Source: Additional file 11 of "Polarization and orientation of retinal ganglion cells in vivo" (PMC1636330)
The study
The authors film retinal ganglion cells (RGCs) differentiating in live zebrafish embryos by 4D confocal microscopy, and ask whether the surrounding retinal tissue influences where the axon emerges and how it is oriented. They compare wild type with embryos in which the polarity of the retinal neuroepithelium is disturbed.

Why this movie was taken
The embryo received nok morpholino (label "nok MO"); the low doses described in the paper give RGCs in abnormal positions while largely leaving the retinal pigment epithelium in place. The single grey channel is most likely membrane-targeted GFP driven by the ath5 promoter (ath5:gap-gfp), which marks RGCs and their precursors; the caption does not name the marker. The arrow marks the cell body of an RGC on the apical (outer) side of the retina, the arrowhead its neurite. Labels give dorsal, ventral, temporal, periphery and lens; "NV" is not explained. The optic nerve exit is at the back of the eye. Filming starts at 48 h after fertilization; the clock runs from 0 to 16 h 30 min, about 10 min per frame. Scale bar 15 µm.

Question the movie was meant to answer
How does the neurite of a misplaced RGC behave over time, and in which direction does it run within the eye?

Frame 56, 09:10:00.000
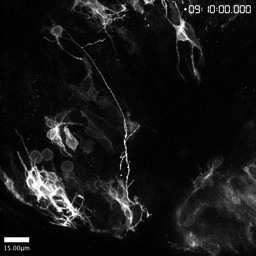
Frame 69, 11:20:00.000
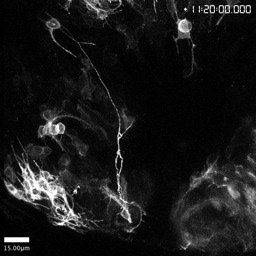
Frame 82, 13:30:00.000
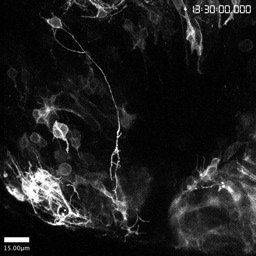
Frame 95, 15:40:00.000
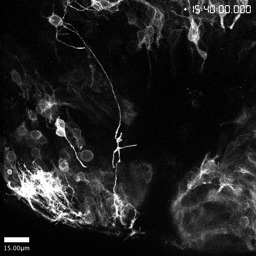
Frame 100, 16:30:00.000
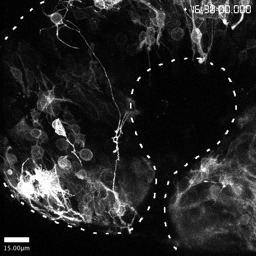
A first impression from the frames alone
A bright precursor divides away from the apical edge and its touching daughters quickly make a directed neurite. Seen: a spindle-shaped cell is round by 10:40 and replaced by an adjoining pair at 11:20. From about 13:10 the still-touching pair extends a lensward-ventral neurite that reaches about 22 µm by 15:00, then partly retracts. Known: retinal progenitors normally divide at the apical surface, though non-apical divisions can occur, and polarity defects displace mitoses. Inference: neither apical mitosis nor the usual migration from the apical surface is needed here for rapid neurite formation or for its direction, which resembles that of the arrowed RGC. Only one neurite clearly dominates, so the two daughters may differ.

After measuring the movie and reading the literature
A displaced retinal cell divides, then grows a neurite
In one zebrafish eye with disturbed tissue polarity, a precursor cell appears to divide away from the outlined outer surface and, under two hours later, its two touching daughters carry one clear process; what sets its direction was not tested.

No nuclear, apical or fate marker and no depth data exist for this movie, so cause and cell identity are untested. What follows is one event: 1 of 2 bright divisions followed here gave a clear long neurite.

In this nok-morphant retina a bright spindle-shaped cell at the lensward edge of a small temporal clump rounds at 10:30, stays round for 40-50 minutes and at 11:20 is cut in two by a bright membrane. The daughters stay in contact. They overlap the clump from 11:30 to 12:00, so their identity across those frames is likely, not proven. After short spikes a bright process appears at 13:00, about 100 minutes after the split. From the soma edge it measures 8 µm then, 26 µm at 15:00, 13 µm at 16:20 and 23 µm at 16:30: fluctuation rather than simple retraction. Drift, splices and dimming do not explain it.

The first reader's wider inference, that neither apical mitosis nor migration from the apical surface is needed for rapid, directed outgrowth, is not established. Depth is unknown, so "away from the apical edge" holds only in the picture. The mother also lies beside a bright point where clump processes converge, 10-11 µm from her centre and 8 µm as she rounds. If that point were an ectopic apical focus, which the paper's report of randomly placed apical markers in nok retinas allows, she might have divided beside an apical surface after all. The neurite leaves roughly on the far side. But evidence against this is real: her axis (64-73°) misses the direction of the point (38-43°) by 25-30°, and a gap separates them beforehand. Older processes ran the same way, so an existing track could also explain direction. Nor can I say the daughters differ: the process first follows their shared border, and two bundled processes would look alike.

The second bright division (split at frame 13) gave no clear long neurite before being obscured. Among five other movies, one, the has mutant, shows an ectopic division; its caption says one daughter later makes an axon, but there a basal process lasts throughout, so fresh rapid outgrowth was not repeated. The paper's scheme already starts from "Ectopic cell division", though it does not mention this pair.

Outside the paper, non-apical mitoses occur in normal zebrafish retina, and zebrafish spinal non-apical progenitors make two neurons with axons within hours. The event is well seen but is one more case of a known kind; what is left is a single timed example in a nok morphant.

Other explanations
1. Ordinary non-apical division of a committed precursor, no local focus needed, about 35%. For: age about 59 hpf; non-apical mitoses occur in normal zebrafish retina at 48 hpf; the axis mismatch above. Against: identity unknown; it sits against a convergence point.
2. Process belongs to an older clump cell, or regrows on an old track, about 10%. For: older processes ran the same way (frames 30-71), overlap in frames 70-73. Against: at frame 79 it is as bright as and continuous with the pair, and stays with it as the clump recedes.
3. No mitosis, about 5%. For: dim round cells persist for hours, so roundness alone is not mitosis. Against: 40-50 min rounding, then a sudden partition into two smaller cells.
4. Division at the outer surface nearer or farther from the viewer, about 5% as a full explanation: depth is lost, so it cannot be excluded. "Away from the apical edge" is true only in the image plane.
Separate open question: two bundled processes, as reported for sister neurons, so "the daughters differ" is not supported.

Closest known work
Nearest: PMC1636330 (source, opened): ectopic division in a has mutant, one daughter later making an axon. Same class. Left as new: one nok-morphant example in which a fresh process appears about 100 min after the split.
PMC5356445 (opened, keyword passages): zebrafish spinal non-apical progenitors divide without apical attachment into two neurons; mitosis at 03:44, axon evident by 07:16; sister axons often bundled. Same sequence; differs in wild type and other CNS regions.
PMC5249142 (opened, keyword passages): atoh7:gap-RFP/anillin movie with a non-apical mitosis in normal zebrafish retina, 30-50 hpf. Differs: no neurite followed in the passages read.
PMC4823885 (opened, keyword passages): atoh7 progenitor division and RGC differentiation; no such case in what I read.
PMC9208757, PMC4529032, PMC9125163 (not opened; search openings only).

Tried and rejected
Drift, splice and dimming artefacts: rejected for frames 57-100. Traces at threshold 55 leak into dim neighbours and at 85 break the process, so threshold 70 is reported; traces in frames 64-71 partly follow older clump processes. Segmentation of the mother failed in frames 65-78, so those focus distances are not used; the focus pick jumped at frame 98. My earlier statement that her upper process points at the focus was too strong and is withdrawn (axis mismatch, a check against). Top-right bright round cell (frames 58-75): two overlapping cells, no clear split, not counted. Second in-movie division: no clear long neurite by frame 29, then obscured, which counts against rapid outgrowth as a rule. Searches for bipolar-progenitor, mitotic-position and rosette papers gave no closer openly available match.

